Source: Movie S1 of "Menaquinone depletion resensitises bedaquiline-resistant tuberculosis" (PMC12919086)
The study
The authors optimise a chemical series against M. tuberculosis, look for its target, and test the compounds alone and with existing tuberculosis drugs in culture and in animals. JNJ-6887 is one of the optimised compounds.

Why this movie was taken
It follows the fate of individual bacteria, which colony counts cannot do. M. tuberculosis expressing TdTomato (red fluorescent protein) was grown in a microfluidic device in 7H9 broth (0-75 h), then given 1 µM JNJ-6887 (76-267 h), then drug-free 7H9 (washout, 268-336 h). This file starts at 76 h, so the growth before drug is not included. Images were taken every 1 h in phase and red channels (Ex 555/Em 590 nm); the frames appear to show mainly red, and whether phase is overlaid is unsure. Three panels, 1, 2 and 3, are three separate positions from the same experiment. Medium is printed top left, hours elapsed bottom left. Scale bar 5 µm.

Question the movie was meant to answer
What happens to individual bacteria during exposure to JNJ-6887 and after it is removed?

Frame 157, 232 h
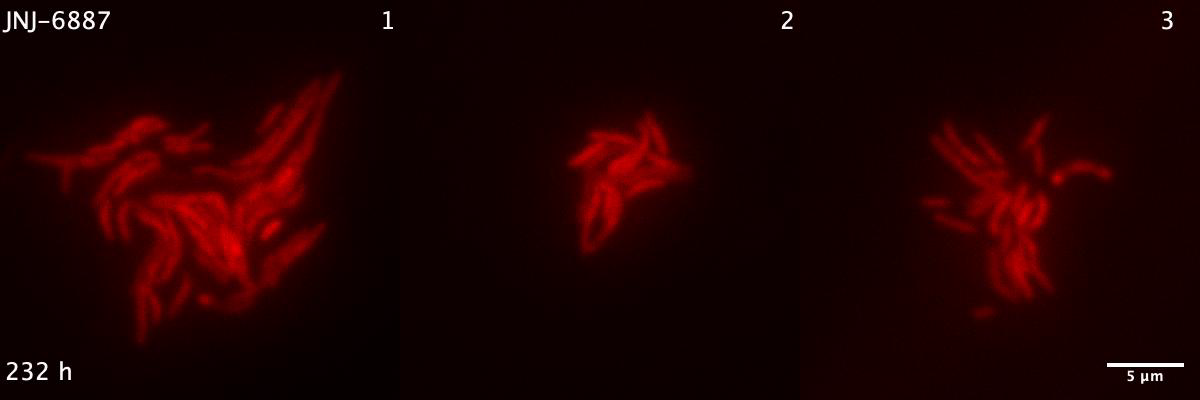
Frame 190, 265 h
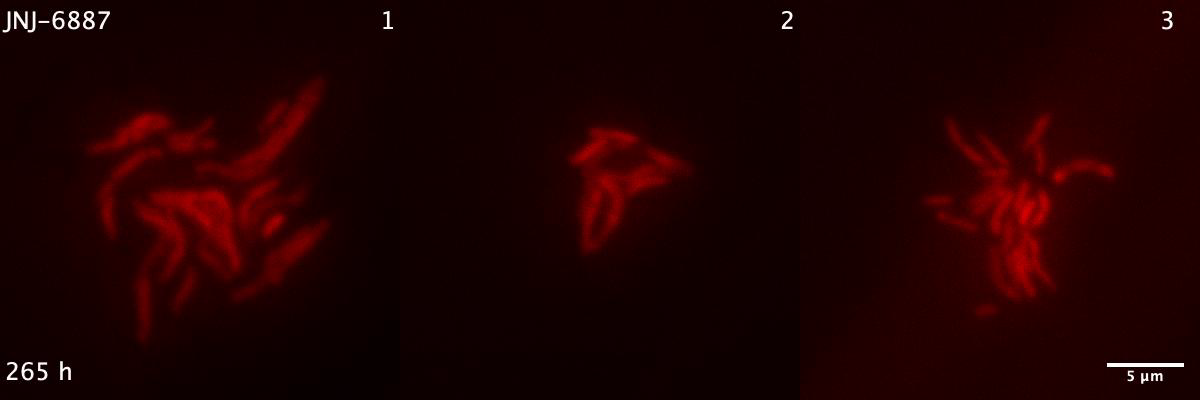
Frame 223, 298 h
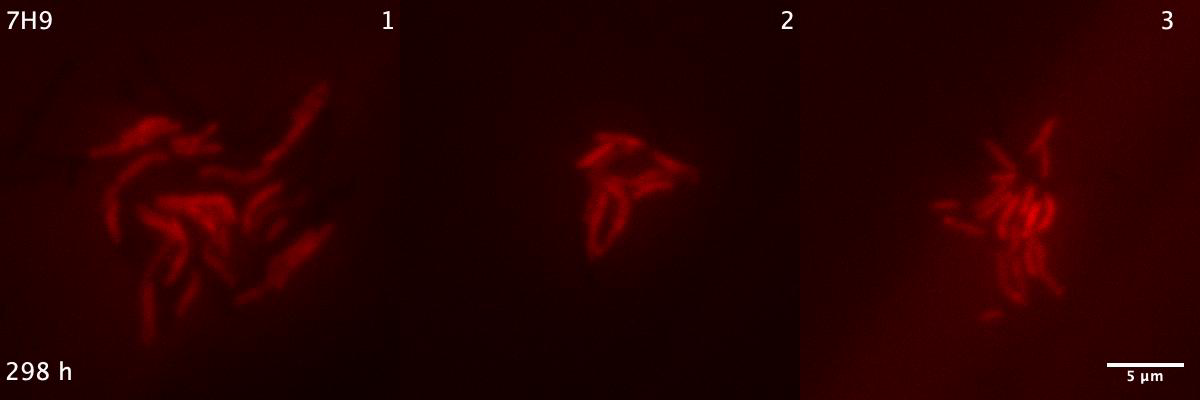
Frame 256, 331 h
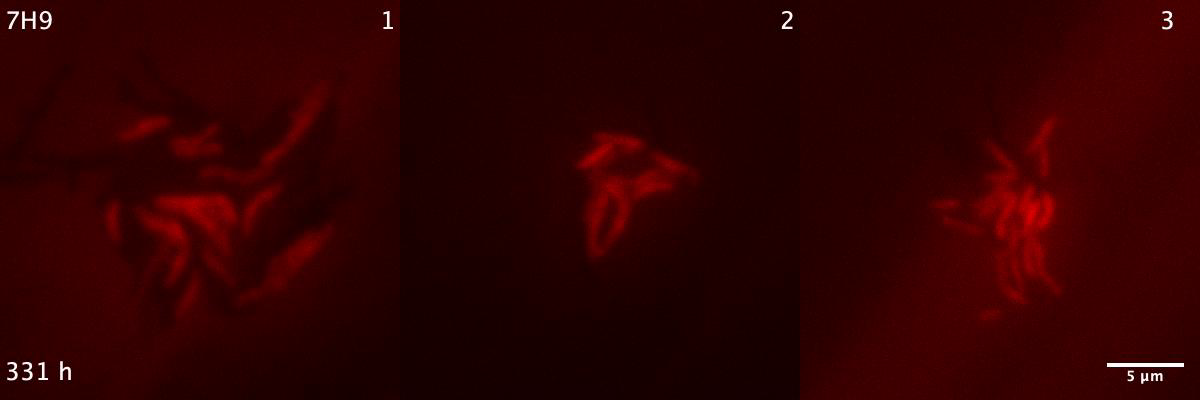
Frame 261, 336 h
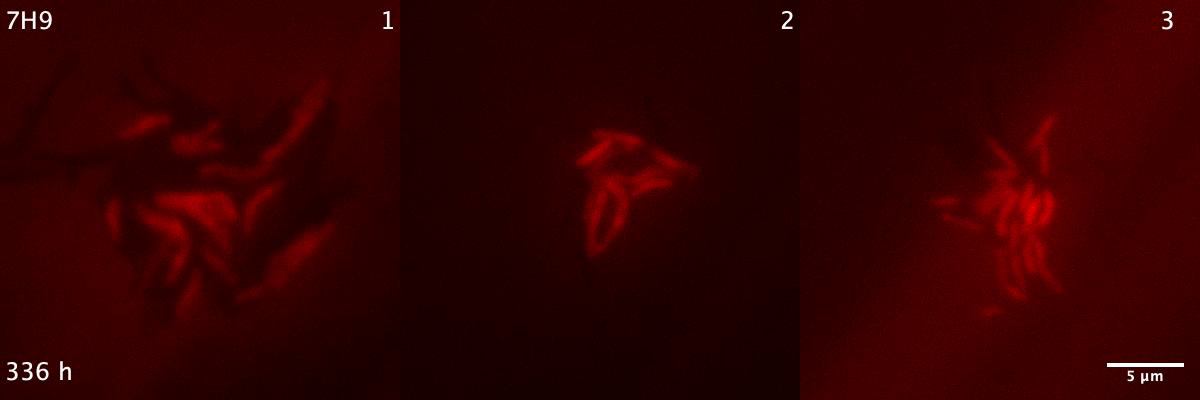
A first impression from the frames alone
Bacteria that lost TdTomato later appear darker than their surroundings, which simple leakage does not predict. Seen: as the background brightens after washout, dark rod-shaped outlines appear where fluorescent rods used to lie, and they stay fixed to 336 h. The notes read these as leaked, emptied bodies. If an envelope lets TdTomato out and stays open, extracellular fluorescent material of similar size should enter and the body should not remain dark. Inference: (a) the envelope opened briefly and resealed; (b) the background is too large or too surface-bound to enter; (c) the cell lost fluorescence without leaking, for example by proteolysis or chromophore damage; or (d) the shape is a bare footprint that the cell shielded from adsorption before it detached. Option (d) would weaken the case against detachment. The ghosts could therefore reveal how these cells fail.

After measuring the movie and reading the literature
Dark rods mark bacteria that lost their glow
In one colony of drug-treated tuberculosis bacteria, nearly every measurable spot where red glow vanished (37 of 39) is later darker than its surroundings, which suggests that the dead bodies stayed in place; in a second colony it was only 6 of 15, at least one lost cell left no clear shadow, and the darkness does not tell how the cells failed.

Two limits come first. The phase channel and any tracer test are absent, so neither the bodies nor the state of their envelopes can be checked directly. And the effect is strong in one colony only.

Under JNJ-6887 bacteria lose their red protein one after another. I detected loss events from fluorescence alone, then asked whether each site was dark at the end. In colony 1, 37 of 39 measurable events were darker than matched empty background. In colony 3 it was 6 of 15, in colony 2 none of 4; glow from survivors and uneven light weaken the test there. Early-chosen sites in both, the upper fan of colony 3 and the lower tip of colony 2, do show shadows. The curved rod of colony 3, which the first reader named, does not: its contrast is 0.016 and its intensity follows its surroundings (slope 0.98). That cell probably left.

Six colony-1 rods, chosen because they looked dark, were 16-18% darker than their flanks; 200 random lines never exceeded 3%. In area terms 77% of measurable lost ground was dark and 23% was not. Some shadows precede washout.

Are these bodies or prints left on the glass? At A and I, lost at 161 and 139 h, the level just after loss was 15 and 21, and the flanks later reached about 50. The shadows went on missing part of the new light: slopes 0.79 and 0.82, against 0.98-1.02 in controls. A simple print should not do this; a permanently repellent patch could. Bodies are therefore likely in colony 1, about 80%. Shorter windows give scattered slopes, 0.69-0.92, and the contrast grows with time, so the exact excluded fraction is uncertain.

Does darkness argue against leakage? Only if the background is dissolved material able to enter. It rises at all three positions together at 259-260 h and mostly after colony 1 has lost 73% of its signal, so locally leaked TdTomato is an unlikely main source. A leaky body with its wall and solids would still look dark. Loss within an hour or two at clear sites favours rupture, but that is inference; resealing and loss without leakage are untested.

The paper shows the outlines in Fig. 1c at 336 h without comment. Fig. S1 plots an 'intact' fraction; I could read its legend but not its graph. The nearest paper opened reports shape-retaining ghosts in antibiotic-treated Corynebacterium glutamicum. What remains new is M. tuberculosis under MenG inhibition and the long persistence.

So the dark rods are real in colony 1 and patchy elsewhere, the conflict with leakage does not hold, and the finding is a modest new case of a known kind. The recorded phase images would settle which sites still hold a body.

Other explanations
1. Bare footprint from shielding before detachment: about 12%. FOR: fixed place and shape. AGAINST: after loss, A and I sat at 15 and 21 counts, their flanks later reached about 50, and the later light was still partly missing (slopes 0.79, 0.82). E is withdrawn from this argument: its site was still at 38 counts after the 168 h drop, so it was not clearly empty. A surface that permanently repels the film is not excluded.
2. Brief opening and resealing: about 10%; untested. Nothing requires it.
3. Loss without leakage (proteolysis, chromophore damage, acidification): about 25%; untested. FOR: a body stays. AGAINST: quick, asynchronous loss; but the event detector favours quick losses.
4. Background too large or surface-bound to enter: compatible with the main reading, inseparable from it.
5. Display or compression artefact: under 3% for colony 1 (controls flat); it may blur or create weak features in colonies 2 and 3.
6. Detachment: unlikely for most colony-1 events; the best explanation for the colony 3 curved rod (inferred); open elsewhere.

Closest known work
Nearest: PMC5007472 (opened at passages), antibiotic-treated Corynebacterium glutamicum in a microfluidic chip: lysed cells kept their shape as visible ghost cells and rapidly lost calcein and PI signal. Same: retained shape after fast loss of contents. Left as new: M. tuberculosis, MenG inhibition, and dark contrast up to about 8 days after loss.
PMC5589797 (opened at passages): M. smegmatis under isoniazid between coverslip and semipermeable membrane; counts lysis and intact fluorescent cells. Similar method and a setting that can hold bodies still; no ghosts in the passages read.
PMC10865782 (opened at passages): rod-shaped E. coli ghosts after phage lambda lysis.
PMC13484751 (opened, short text): M. smegmatis loses GFP and takes up PI after phage D29.
PMC8341626 (opened at passages): unlabelled mouse cells dark in fluorescent fluid; explains the optics.
PMC5312080 (MenG inhibitor): seen in search only.

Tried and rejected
Relative motion of shadows and survivors: similar within a few pixels, some matches poor (0.37-0.56); undecided. Whole-frame registration unreliable. Slow refilling: older shadows are not paler, but this does not show sealing. Lamp change as the sole cause: background and cell-brightness changes correlate weakly in colony 1 (0.41), not in colony 2 (0.21), moderately in colony 3 (0.51). Withdrawn from the first draft: that E was lost at 168 h and supports the case against a footprint; that background at the sites was a fifth of its final level (locally about 30-40%); that colony 3's curved rod is merely ambiguous (no clear shadow). Spur G is unreliable: uneven flanks, window slopes 0.92 and 0.73. D has no clear loss time; a dim elongating rod lay near it at 101-131 h.

